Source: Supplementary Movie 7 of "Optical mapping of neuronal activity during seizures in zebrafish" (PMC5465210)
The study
The authors image the brains of 4-day-old zebrafish larvae carrying a calcium sensor in all neurons, expose them to the convulsant drug pentylenetetrazole (PTZ), and record brain fluorescence, in some experiments together with tail movement.

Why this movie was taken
It is a check of the mounting method, filmed during a convulsion. The head is fixed in agarose, dorsal side up, and the agarose around the tail has been cut away so the tail can move. Companion movies show a larva fully embedded in agarose and a tail-free larva treated with a paralysing agent. The larva is Tg(elavl3:GCaMP6s): grey level is GCaMP6s fluorescence in neurons, brighter when calcium rises. Single panel, wide-field fluorescence (a projection of the whole depth, not an optical section), showing the brain. The caption says playback is 10x real time; the PTZ dose, frame interval and scale are not given for this movie, and no clock or scale bar is visible in the frames supplied.

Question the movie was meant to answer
With this mounting, how much, if at all, does the head move in the image during a convulsion, and when?

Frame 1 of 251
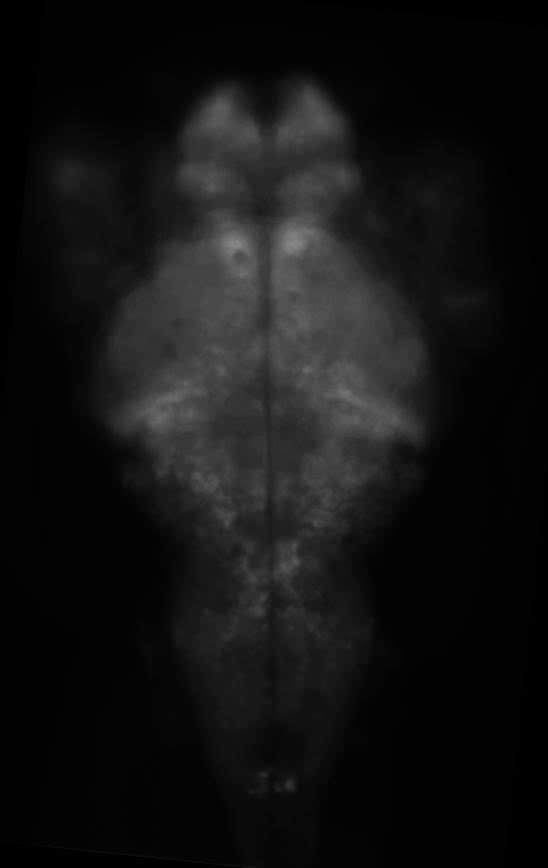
The system is the brain of a 4-day-old zebrafish larva, seen from above with the forebrain leading. The paired telencephalic lobes sit in front, then two bright spots beside the midline, probably the habenulae. Behind them lie the broad optic tecta, oblique bright bands along the border between tecta and cerebellum, and the hindbrain tapering into the spinal cord. Normally, GABA-releasing neurons restrain excitatory ones, and hindbrain neurons send motor commands down the cord to the tail. PTZ blocks GABA-A receptors, so excitation can recruit ever more neurons until they discharge together. Calcium then enters the firing cells and GCaMP6s brightens, outlasting the spikes by a second or so. If that discharge reaches the spinal motor circuits, the freed tail muscles can contract and pull on the fixed head, which is what this mounting test probes.

At this moment the brain looks to be between large discharges: fluorescence is low, with no region flooded by calcium. One caudolateral spot in the tectum is already about a fifth brighter than the same place across the midline. This spot, the habenular area, the border bands and a small cluster at the caudal end of the hindbrain could reflect dense sensor-expressing cells as easily as activity. The midline is straight and the tissue sharp enough to resolve fine clusters, giving a resting position against which later head movement can be judged.

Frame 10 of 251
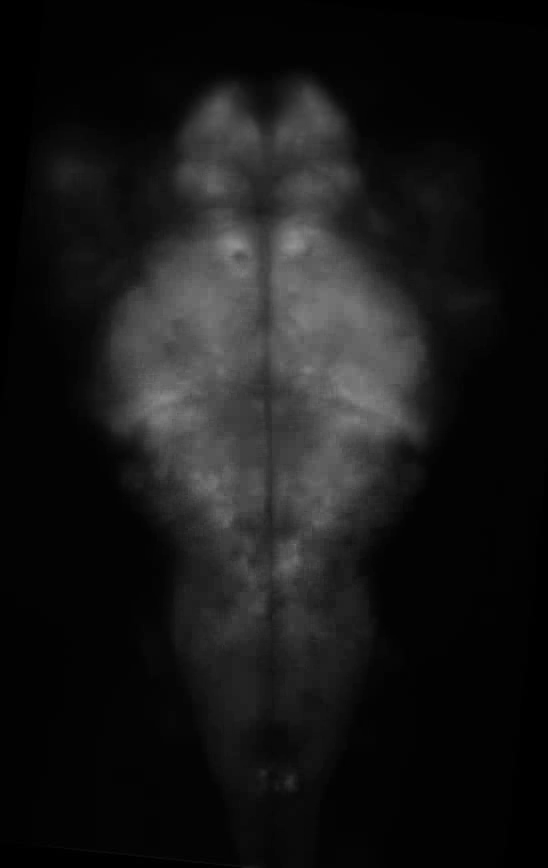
A large discharge starts across the midbrain, cerebellum and hindbrain almost together. Neurons stay at resting calcium through frame 6, begin to brighten at frame 7 and climb clearly from frame 8. By frame 10 GCaMP6s is up 40-50% in both tecta, the cerebellar region and the rostral and middle hindbrain, about 25% in the caudal hindbrain, but only about 3% in the telencephalon. This is regional calcium entry rather than a change in illumination, and it recruits the hindbrain as strongly as the tectum. Both sides rise together, as expected if commissural excitation, no longer checked by GABA-A inhibition, recruits the two halves. Where it began cannot be resolved at this sampling, and work on other PTZ-treated larvae disagrees, reporting spread from front to back [PMC6424556] or from back to front [PMC9139036].

The habenular spots brighten by only a few percent and the caudal cluster hardly at all, which favours dense sensor expression there. That cluster gives the first sign of movement. At frame 7, as the calcium rise begins, it jumps toward the head by roughly 0.4% of the brain's length and partly returns in the next frame, while the midbrain holds its place. A brief contraction of trunk or tail muscle probably pulled on the hindbrain. Fine hindbrain texture then softens under glow from active cells, perhaps with a slight focus change.

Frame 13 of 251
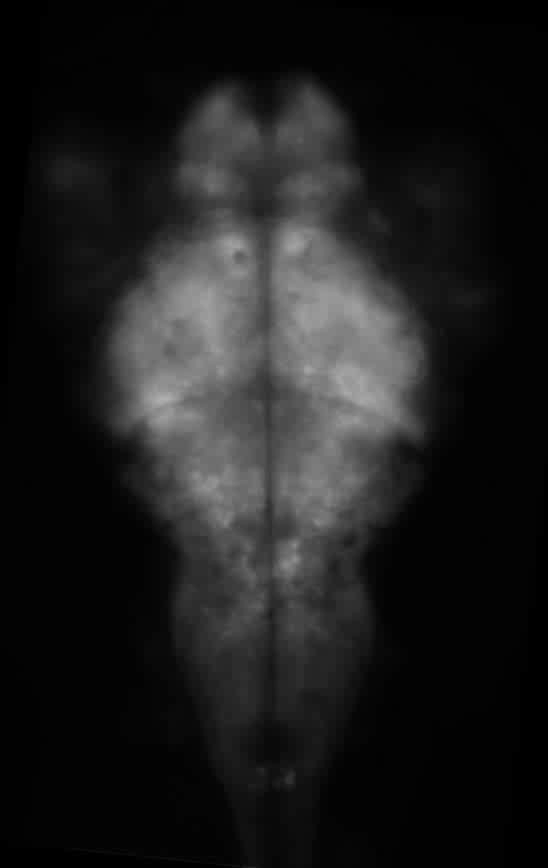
The discharge is still building, and it belongs to the hindbrain as much as to the midbrain. By frame 13 GCaMP6s has about doubled over rest in the tecta, the cerebellar region and the rostral and middle hindbrain, and the caudal hindbrain is up about 60%. The telencephalon has gained less than a tenth, which agrees with other larvae in which PTZ left telencephalon and habenulae the least affected [PMC9139036]. A climb this sustained suggests continued firing and recruitment of more cells, although calcium build-up in cells already firing, read through a slow sensor, would look similar. The two sides still climb together, consistent with strong coupling across the midline or a shared drive.

With motor regions and the rostral cord now gaining calcium, the hindbrain begins to move. The caudal cluster creeps toward the head by about 0.6% of the brain's length, while the habenular area and tectum hold their positions within about 0.1%. Glow spreading from active cells should brighten this landmark without carrying it forward, so the shift probably reflects muscle pulling on the caudal head or tilting it. The tail itself is out of view.

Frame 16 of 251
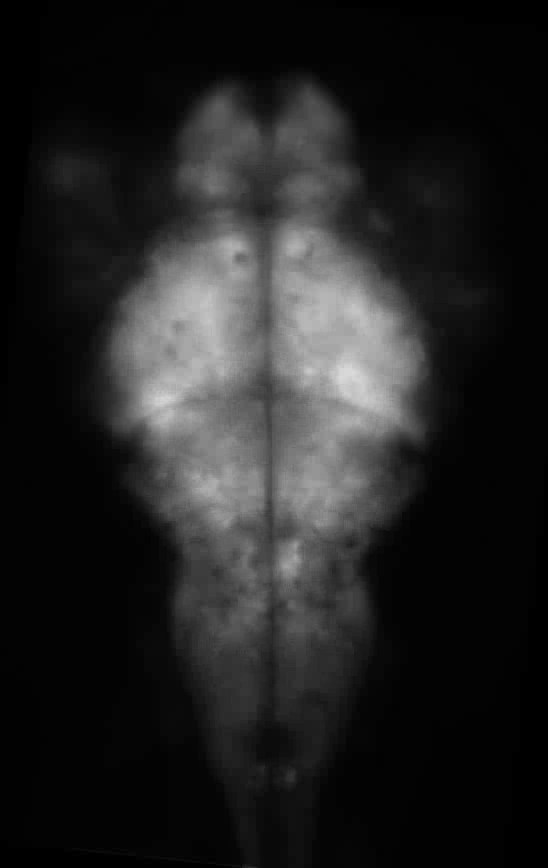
The discharge keeps growing along most of the brain's length. By frame 16 calcium signal stands at about 2.4 times rest in the tecta and cerebellar region, 2.3-2.5 times in the rostral and middle hindbrain, and nearly twice rest in the caudal hindbrain, with no plateau. Only the telencephalon lags, about a tenth above rest. The brightest spot is a caudolateral patch of tectum on one side, just in front of the cerebellar border. It was already brighter than its counterpart at rest, and both have risen by almost the same factor of about 2.5. The asymmetry so far looks like more sensor-expressing tissue, perhaps including the torus semicircularis beneath the tectum, rather than harder firing there.

The caudal hindbrain cluster has now shifted headward by nearly 1% of the brain's length. The habenular area and tectal gaps begin to slide slightly the other way, toward the tail. Opposite shifts at the two ends fit a small tilt or bowing of the head better than a slide of the whole brain, and muscles driven by the seizing hindbrain and cord are the likely cause.

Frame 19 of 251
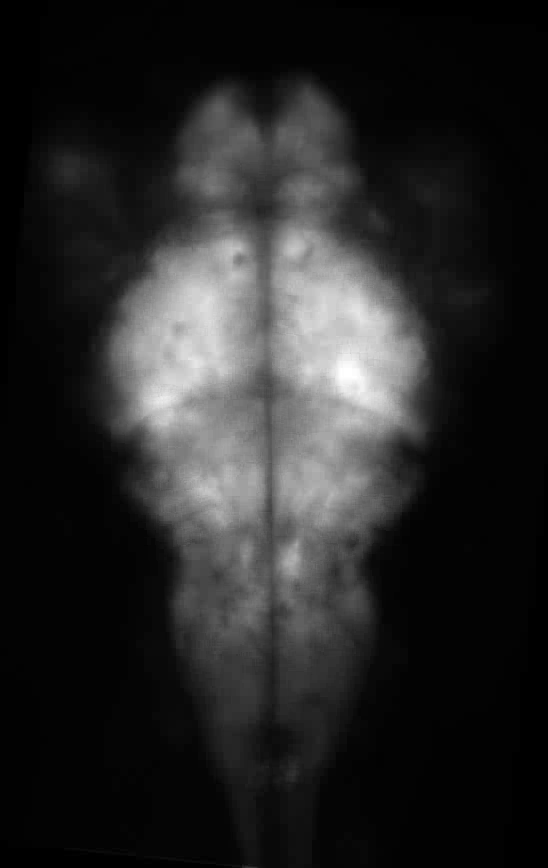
The discharge is intensifying throughout midbrain and hindbrain. By frame 19 the tecta, cerebellar region and rostral and middle hindbrain reach 2.6-2.9 times their resting GCaMP6s signal, and even the caudal hindbrain has doubled. The rostral cord brightens with it, so calcium is rising along the path to the motor circuits, though some of that light may be scattered from brighter tissue. The telencephalon is only about 15% up. The caudolateral tectal patch reaches the top of the display range at frame 19, so further gain there will be hidden. Just before that, its lead over the matching site was still close to the resting ratio, so recurrent excitation seems to be amplifying both sides about equally.

The head is now visibly displaced at a small scale. The caudal hindbrain cluster sits about 1.1% of the brain's length nearer the head than at rest, and the tectal gaps and habenular area lie about 0.4-0.6% nearer the tail. The midline does not swing sideways, so the residual motion runs along the body axis, or in depth, rather than laterally.

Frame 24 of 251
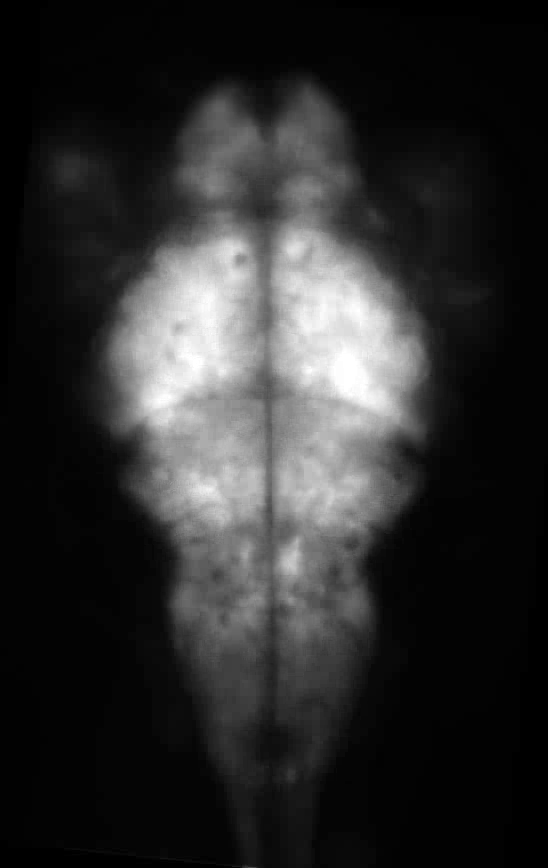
The discharge nears its ceiling in the midbrain while the rest of the brain is still catching up. By frame 24 both tecta stand a little above three times their resting GCaMP6s signal and their steps are shrinking. The cerebellar region and rostral and middle hindbrain have also passed three times rest, and the caudal hindbrain is at about two and a half times. The telencephalon is about a quarter up. The clipped area of the caudolateral tectal patch widens, as more of the tissue around it reaches the top of the display range, so its asymmetry can no longer be measured. Excitation has therefore recruited the motor hindbrain fully, not just the visual midbrain.

Movement continues with the firing. The caudal hindbrain cluster shifts back by about 0.4% of the brain's length at frame 20 and then forward again, ending about 1.1% headward of rest. The habenular area and tectal gaps reach their greatest tailward shift, about 0.6-0.7%, at frame 22 and begin to ease. Back-and-forth steps of this kind fit repeated muscle contractions tugging the embedded head. Hindbrain texture remains softer than at rest, so some of the motion may be in depth.

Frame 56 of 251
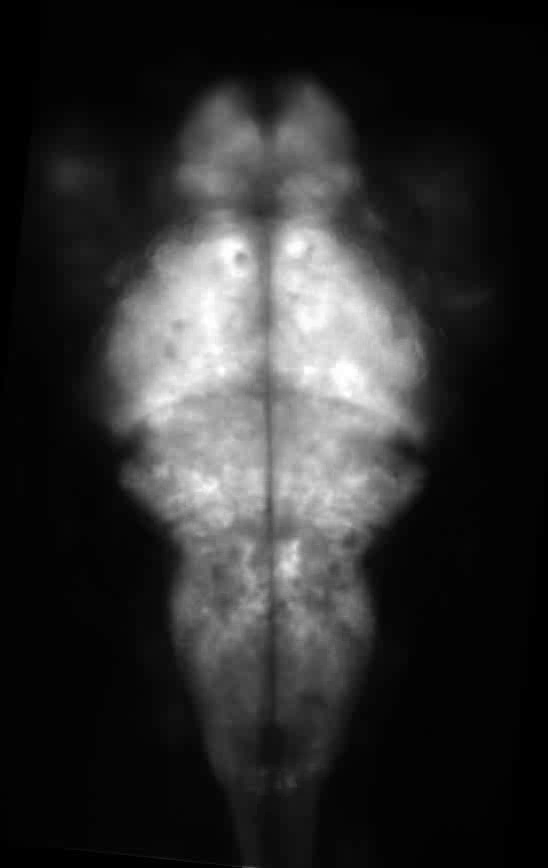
The discharge crests in sequence from midbrain to hindbrain to forebrain, then starts to subside. The tecta peak near frame 33 and hold within 5% of that until about frame 45-48. The cerebellar region and rostral to middle hindbrain peak around frames 37-42, the caudal hindbrain near 47 and the telencephalon near 51, about 45% above rest. Tectal glow scattered forward would peak with the tecta, so the late telencephalic rise probably includes real recruitment. At its crest the hindbrain reaches 3.5-3.8 times rest, at least matching the tecta. By frame 56 the tecta are fading while the hindbrain is just below its peak. Firing is probably weakening as potassium currents, transmitter depletion or depolarisation block set in, while pumps clear calcium; the slow sensor makes the fall lag behind the spikes.

The plateau is also when the head is jerked. The caudal hindbrain cluster jumps between about 0.4% and 1.4% of the brain's length headward of rest, with steps near frames 30, 33, 36, 41, 46-48 and 54, and other hindbrain landmarks jump with it. The midbrain instead eases back smoothly toward rest. Calcium changes slowly, so jumps this abrupt point to muscle twitches. They stop after frame 54, as the tectal plateau gives way, leaving a small offset.

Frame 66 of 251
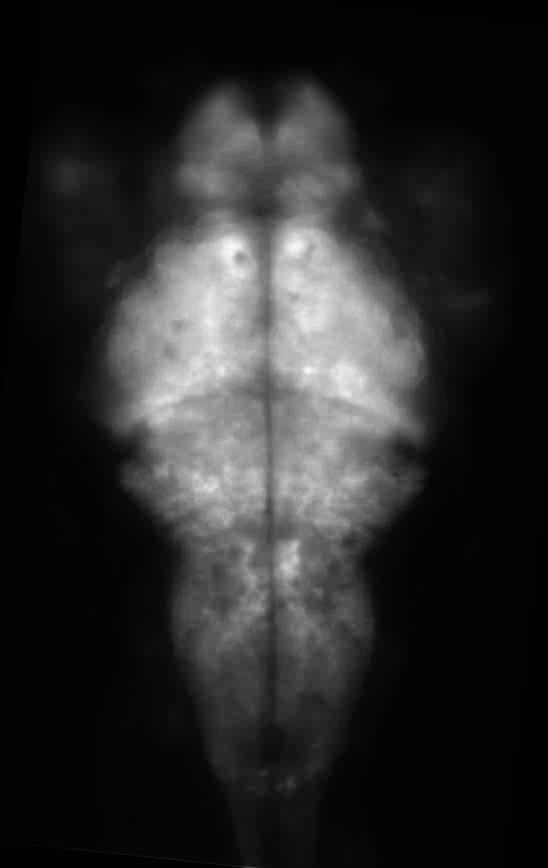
The discharge is winding down in midbrain and hindbrain alike. Between frames 56 and 66 the tecta lose about a tenth of their light, and the cerebellar region and the hindbrain lose a similar share, down to its caudal end, as expected if firing has weakened or stopped and pumps and exchangers are clearing the load. The telencephalon dims only slightly. The caudolateral patch falls back into the display range at about frame 60. It is now only about a tenth brighter than its counterpart, less than the gap present even at rest, because the counterpart is shedding its calcium more slowly. All these regions stay at more than twice rest, so recovery is incomplete, and some firing could persist beneath the slow sensor's decay.

The jerks have ceased with the plateau. The caudal hindbrain cluster drifts smoothly back, from about 0.35% to 0.2% of the brain's length headward of rest, without a single abrupt step. A smooth drift suggests muscles and agarose relaxing rather than fresh contractions, so the motor outflow of this seizure has probably ended or become too weak to move the head.

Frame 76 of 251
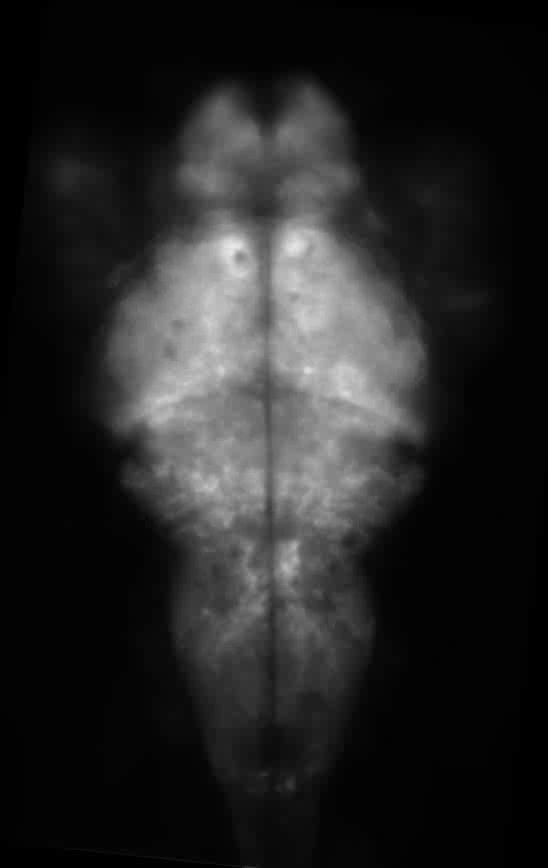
The brain keeps recovering as a whole: tecta, cerebellar region and hindbrain lose calcium a little at each step, in similar proportion and with no rebound or second discharge. By frame 76 they stand at about 2.1-2.6 times rest. The telencephalon, which rose last, also dims a little. The caudolateral patch is only modestly brighter than the tissue around it, so it fades along with the overall load.

The tectal fall has been under way since about frame 46-48. At 10x playback and an ordinary video rate, that would be roughly ten seconds or more of real time, although the frame interval is not given. GCaMP6s usually decays within a few seconds once spiking stops, so sensor lag, which I stressed earlier, probably cannot explain the whole tail. Firing that tapers off rather than stopping abruptly, or slow clearance of a very large calcium load, fits better; the two cannot be separated here.

The head finishes returning to its starting place. The caudal hindbrain cluster completes its drift back by about frame 73, and the tectal and habenular landmarks lie within about 0.1% of the brain's length of rest. The displacement was therefore elastic: the agarose let the hindbrain give during the seizure but did not let it slip.

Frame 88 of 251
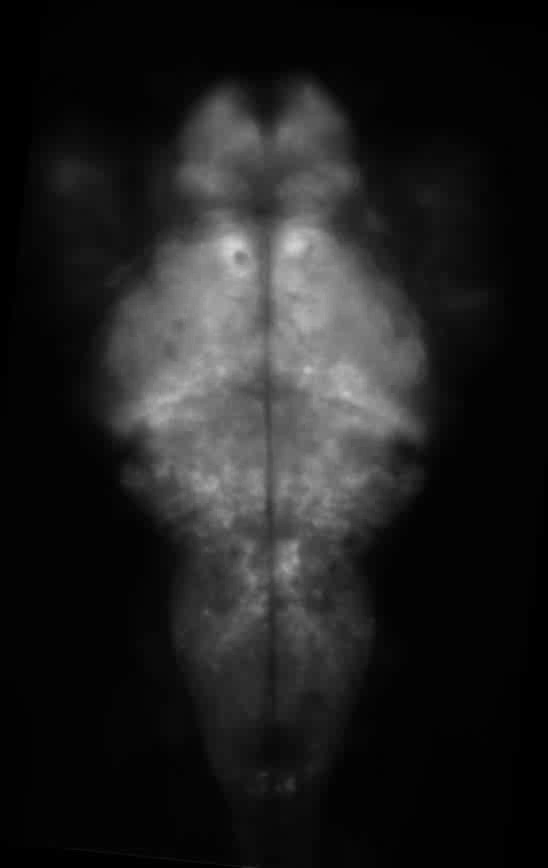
The discharge keeps fading along the same smooth course. Tectal, cerebellar and hindbrain neurons on both sides lose calcium at each step and in similar proportion, reaching about 1.8-2.2 times rest by frame 88, with no rebound, so no new burst strong enough to refill them has begun. The telencephalon falls more slowly, which still points to regional recovery rather than falling illumination.

As the broad glow recedes, the bands along the tectal-cerebellar border stand out on both sides, and the once-dominant patch is now only a local bright spot beside one of them. These bands may hold the last raised calcium, or their densely packed cell bodies may simply contribute more sensor; they were also prominent in frame 1, which favours the second reading. PTZ presumably still blocks inhibition, so this quiet probably reflects neuronal fatigue and calcium clearance, not restored GABA-A control.

The midline, tectal dark gaps and caudal cluster stay in register with their resting positions. No visible movement accompanies recovery, as expected if the motor circuits are no longer firing strongly.

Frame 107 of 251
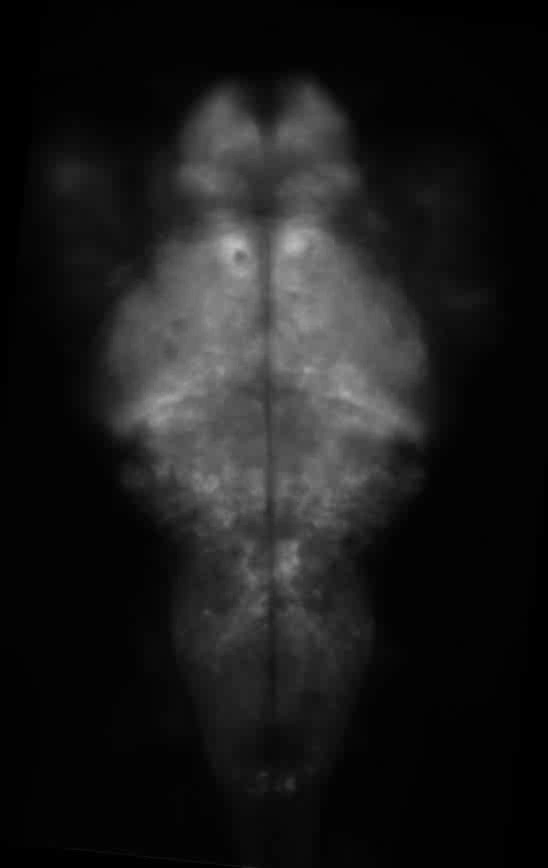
The brain is still drifting back toward rest, with no new discharge. Neurons in the tecta, cerebellar region and hindbrain lose a little more calcium from step to step, reaching about 1.5-1.7 times rest by frame 107, and the fall looks shallow, as expected for the tail of clearance when firing is sparse or over. The once-dominant caudolateral patch now barely outshines the matching site across the midline. It led by about a fifth even at rest, so this near-equality does not mean the two sides were equal before the seizure; the counterpart simply keeps more residual calcium. Its cells may have fired longer, or may clear their load more slowly.

The border bands stay brighter than the tectum around them on both sides, which leans toward densely packed sensor-expressing cells rather than leftover activity. The habenular area also dims, and the telencephalon slightly, but every region is still above its level in frame 1, so there is no need to invoke bleaching.

The midline, tectal dark gaps and caudal cluster keep their positions, so recovery continues without visible head movement.

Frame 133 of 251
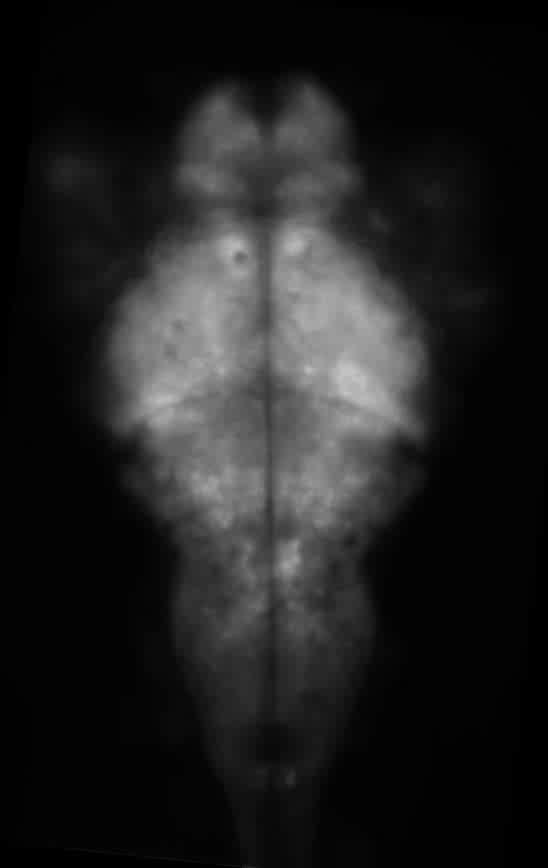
A second discharge has begun, and it recruits the same midbrain-hindbrain network as the first. Calcium bottoms out around frames 124-126, at about 1.3-1.4 times rest in the tecta, then climbs steeply from frame 127-128. The favoured caudolateral patch lifts about one frame before its counterpart and gains faster, its lead over that site widening from almost nothing to about a quarter by frames 131-133. That hints at an excitable site recruited early, though residual calcium on the other side makes its relative gain look smaller. With PTZ presumably still blocking GABA-A receptors, the quiet interval was probably a refractory period, with recurrent excitation igniting again once neurons recovered.

By frame 133 the cerebellar region and hindbrain have risen as steeply as the tecta, to more than twice rest, and the caudal hindbrain and rostral cord rise as well. The telencephalon barely changes, so illumination is not the cause.

The head moves again with the onset. The caudal hindbrain cluster twitches headward at frame 127, the first frame of general brightening, just as it did at the first onset. By frame 133 it has shifted about 0.7% of the brain's length, while the tectum and habenular area have moved no more than about 0.2%. Muscle contraction driven by the renewed discharge is the likely cause.

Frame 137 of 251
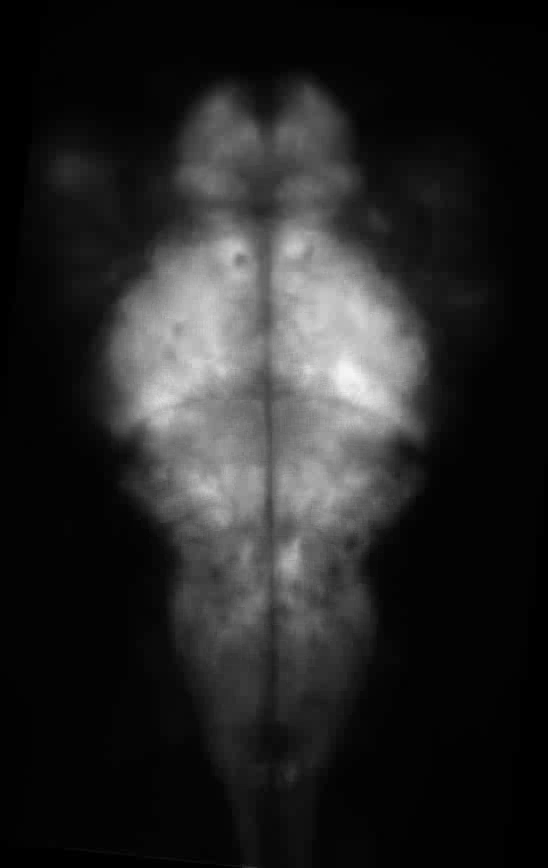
The second discharge is growing through the same circuit as the first. By frame 137 the tecta, cerebellar region and rostral to middle hindbrain are all at about three times rest, and the caudal hindbrain is above twice rest; the favoured caudolateral patch stays about a quarter ahead of its counterpart and approaches the top of the display range. The telencephalon again gains only a few percent. This repeated pattern fits recurrent excitation reigniting a recovered network, with PTZ presumably still weakening GABA-A inhibition, and the hindbrain is a full participant.

Movement grows with it. The caudal hindbrain cluster has moved about 1% of the brain's length toward the head by frame 134 and stays there. At frame 137 the hindbrain texture blurs as the tectal gaps and habenular area shift slightly tailward, by about 0.4-0.6%. The midline stays straight, so the head is not swinging sideways. As in the first discharge, opposite shifts of front and rear suggest a slight tilt or bowing as tail or trunk muscles contract, though the tail is out of view.

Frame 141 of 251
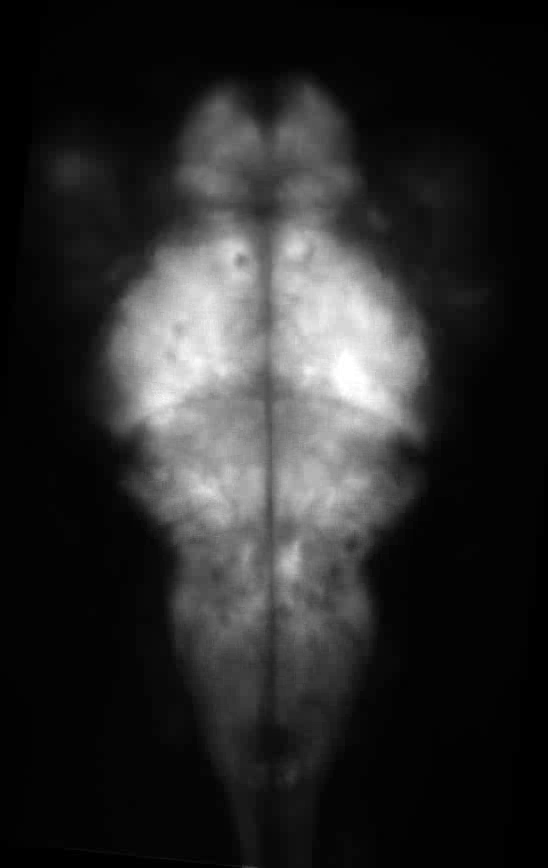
The second discharge is still growing, with no plateau yet: tectal, cerebellar and hindbrain neurons on both sides gain calcium from frame 138 to 141. The favoured caudolateral patch reaches the top of the display range at frame 138, and its clipped area then widens, so its lead over the other side can no longer be measured. It clips about 11 frames after this rise began, against about 12 in the first discharge, so recruitment is not clearly faster, and the patch had leftover calcium to start from. The telencephalon changes little.

The hindbrain is now being jerked. From a position already about 1% of the brain's length headward of rest, the caudal cluster jumps to about 1.6% at frame 139 and springs back by frame 140. The rostral hindbrain cluster makes a smaller jump in the same frame, so this is tissue moving together rather than one cell group changing brightness. A jump and return within two frames is far faster than the calcium signal changes and fits a single muscle twitch. The tectum and habenular area stay displaced slightly tailward, without a matching jump.

